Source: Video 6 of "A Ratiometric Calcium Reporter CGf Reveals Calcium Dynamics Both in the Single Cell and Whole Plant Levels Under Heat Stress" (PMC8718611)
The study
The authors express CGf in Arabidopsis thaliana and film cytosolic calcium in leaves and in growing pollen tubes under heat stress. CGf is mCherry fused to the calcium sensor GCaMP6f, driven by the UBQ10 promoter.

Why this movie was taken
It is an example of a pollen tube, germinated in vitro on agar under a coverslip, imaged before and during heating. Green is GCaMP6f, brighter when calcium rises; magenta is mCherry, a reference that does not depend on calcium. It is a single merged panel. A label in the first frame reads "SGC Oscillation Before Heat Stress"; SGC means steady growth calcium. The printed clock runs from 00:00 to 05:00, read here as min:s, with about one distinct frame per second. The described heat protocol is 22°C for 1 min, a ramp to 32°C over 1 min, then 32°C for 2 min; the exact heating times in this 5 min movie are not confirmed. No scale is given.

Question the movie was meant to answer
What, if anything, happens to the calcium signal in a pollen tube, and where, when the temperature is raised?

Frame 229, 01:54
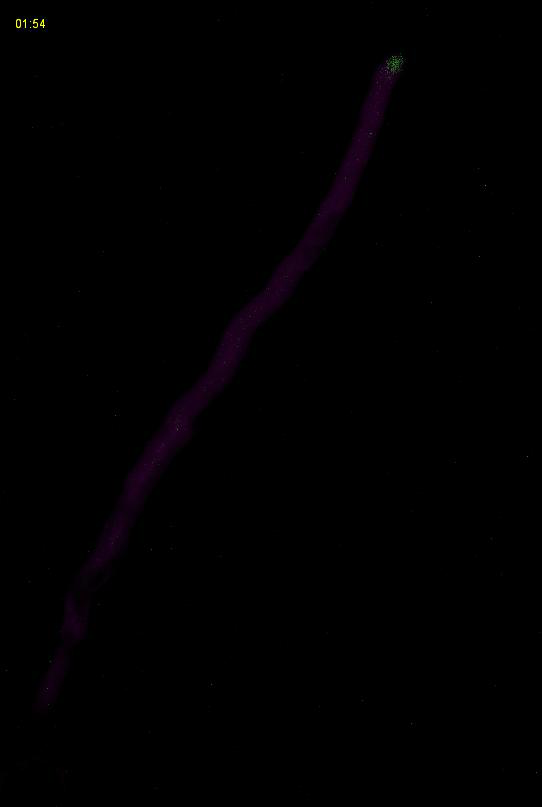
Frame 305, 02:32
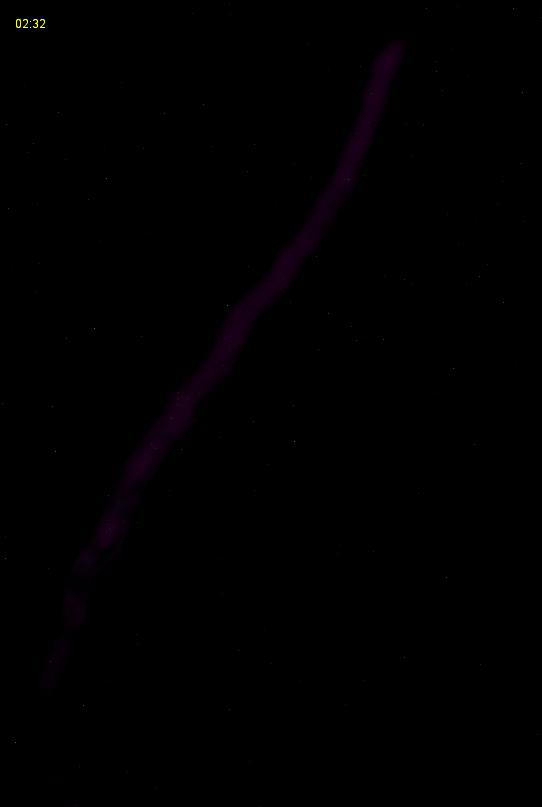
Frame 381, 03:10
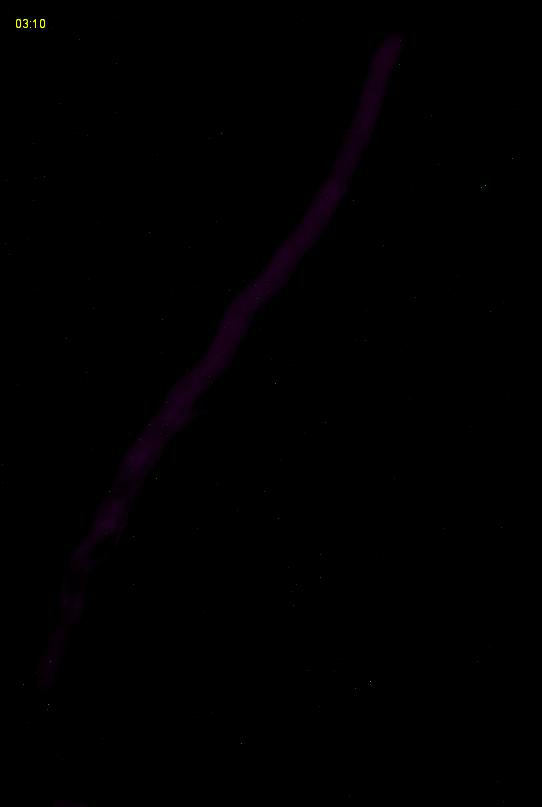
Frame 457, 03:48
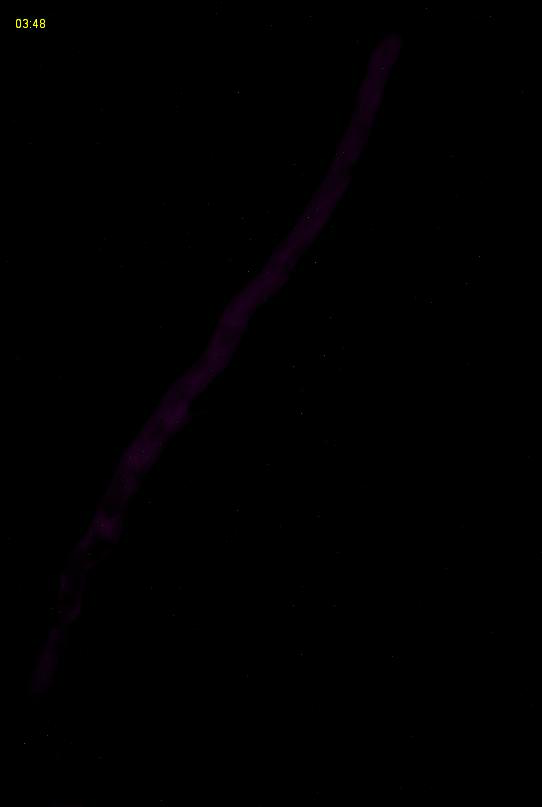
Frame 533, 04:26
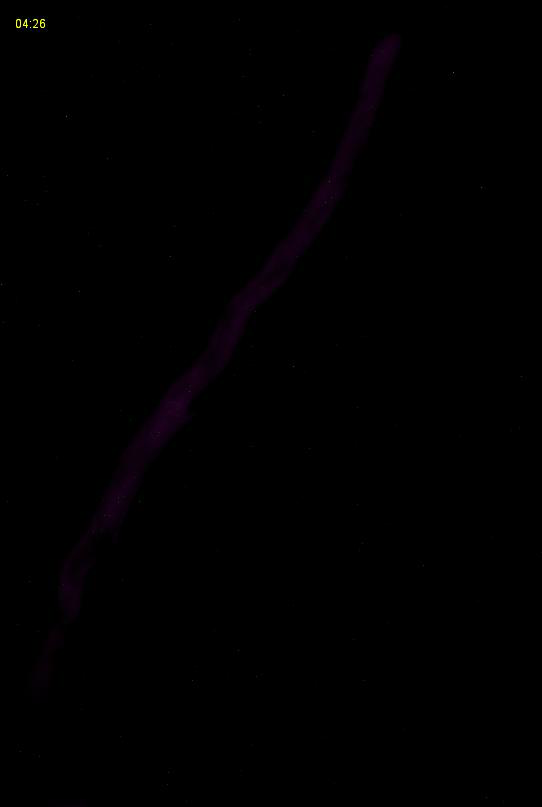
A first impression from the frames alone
Silent arrest: apical calcium gradient and growth are lost almost together, with no spike, surge or wave afterwards. Apical GCaMP6f falls well ahead of mCherry from about 01:39, flashes last at 01:55–01:56, and is absent in every second from 01:58 to 05:00. Apex advance breaks at about 01:56. mCherry still fills the tube to the dome and the cytoplasm keeps moving, so the cell has not burst. In other work, arrested Arabidopsis tubes commonly show large tip calcium spikes (PMC5853864), and a sister tube under the same heating labels stops growing yet flashes about every 13 s. A quiet arrest has been described for RALF4 (PMC11591785). Inference: warming may push the tip into one of two arrested states, silent or spiking. Failed apical influx would explain the silent one, but stronger clearance would look the same.

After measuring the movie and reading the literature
Heat quiets pollen tube tip calcium; growth stops
When this one pollen tube is warmed to 32°C it stops growing and its bright tip calcium signal drops below what the movie can display, a common and reversible response that the authors already name, plot and count.

A growing pollen tube keeps a bright calcium cap at its tip. The first reader saw the cap vanish on warming, growth stop almost together with it, and nothing follow. In this one tube the pixels bear that out. What cannot be tested comes first: one merged display movie shows neither that heat was the cause in this tube, nor why calcium fell, nor whether its loss stopped growth.

Apical green averages 95 units in the first minute, fades from about 80 s, nearly disappears at 111-113 s, fires once more at 114-116 s and stays at the shank level from 118 s. For three minutes the apex exceeds the shank by 0.14 on average, with no rhythm. The same measurement in Video_5, a tube under the same labels, finds flashes every 11-15 s despite dimming mCherry.

The tube drifts as heating starts. After registration, growth bends at 107.5-111.5 s depending on the estimator. I first read this as arrest before the last flash. Tracking mCherry alone went against me: the tip pauses, then advances another 2-3 px with that flash and stops by 117 s. The reader's 'almost together' at 01:56 stands.

Two measurements speak against 'silent'. The reference dye falls by more than half along the whole tube, so focus or bleaching contributes. The green display is floored, while the paper's ratio settles at 20-25% of maximum with shallow ripples.

The interpretation, two arrested states, is the paper's own. It names them AGC and DC, cites this movie for DC, shows both kymographs and ratios, finds DC 3.5 times commoner (n = 30), reports 8-fold more shifts at 32°C than 22°C, and at least a twofold ratio drop in three lines. Figure S6 shows another DC tube losing its cap and the same tube recovering, with growth resumed in six tubes. Several of the reader's proposed checks were therefore already done. Among the movies opened, 0 of 4 others repeat the silent arrest; the only other heating movie spikes. Failed influx versus stronger clearance remains speculation.

Elsewhere, spiking on arrest is known (PMC5853864), as is a quiet arrest with loss of the tip gradient after RALF4 (PMC11591785). My searches found no second report of heat doing this.

What is left is a drift-corrected timing in one tube. A real observation, already reported; low interest.

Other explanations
1. Focus loss, bleaching or display floor alone. For: mCherry dims along the whole tube from about when heating and drift begin. Against: normalised apical green falls about 40-fold, growth stops in geometry, Video_5 dims yet flashes, Fig. 6E is a ratio. As the whole cause about 0.03; as exaggerating the depth about 0.9.
2. Cell death or burst. For: signal and growth both end, and recovery is not filmed here. Against: mCherry fills the dome and width stays 22-25 px; the paper reports all tubes viable and recovery in 6 of 6 DC tubes. About 0.02.
3. Chance unheated arrest. For: Fig. 5 shows spontaneous arrest. Against: that arrest spikes, and shifts in 4 min are about 6% at 22°C against about 78% at 32°C. About 0.04.
4. A long gap in a spiking arrest. Against: no flash in 182 s, against 11-15 s spacing in Video_5. About 0.05.
5. Order of calcium loss and arrest. Not separable: the tip pauses as the cap fades and makes a last small advance with the last flash.

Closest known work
Nearest: PMC8718611 (source, opened): the same movie, outcome, two-state split, counts and recovery; it says dampened with a residual ratio rather than silent. Nothing substantial is left as new, only drift-corrected timing in one tube.
PMC11591785 (opened, passages): synthetic RALF4 sharply lowers apical calcium, nearly abolishes the tip gradient and stops growth; a peptide trigger, no heat.
PMC5853864 (opened, passages): growing Arabidopsis tubes have a higher tip baseline, arrested tubes spike; no heat in the passages read.
PMC9810639 (not opened, abstract): disrupting RALF signalling abolishes the tip gradient, MLO channels implicated.
PMC6057101 (not opened, abstract): CNGC16 knockout and heat-stressed pollen transcriptome.

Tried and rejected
Arrest before the last flash: one-bend fits suggested it, but mCherry-only tracking shows a further 2-3 px advance with that flash; dropped. Raw tip position (false retraction at 66-80 s, false advance to about 175 s): drift. Late apical flashes or hidden rhythm: none, while the method finds Video_5's rhythm. Shank surge or wave after loss: none. Shank flicker near 45-60 s as a heat response: it starts before heating. Same timing in Video_5: after rough registration its growth bends at about 96 s and it then spikes, with residual drift of 0.04-0.07 px/s and worsening fit, so the order cannot be compared. Searches for other work on heat and pollen tip calcium found only the source paper as a direct match.

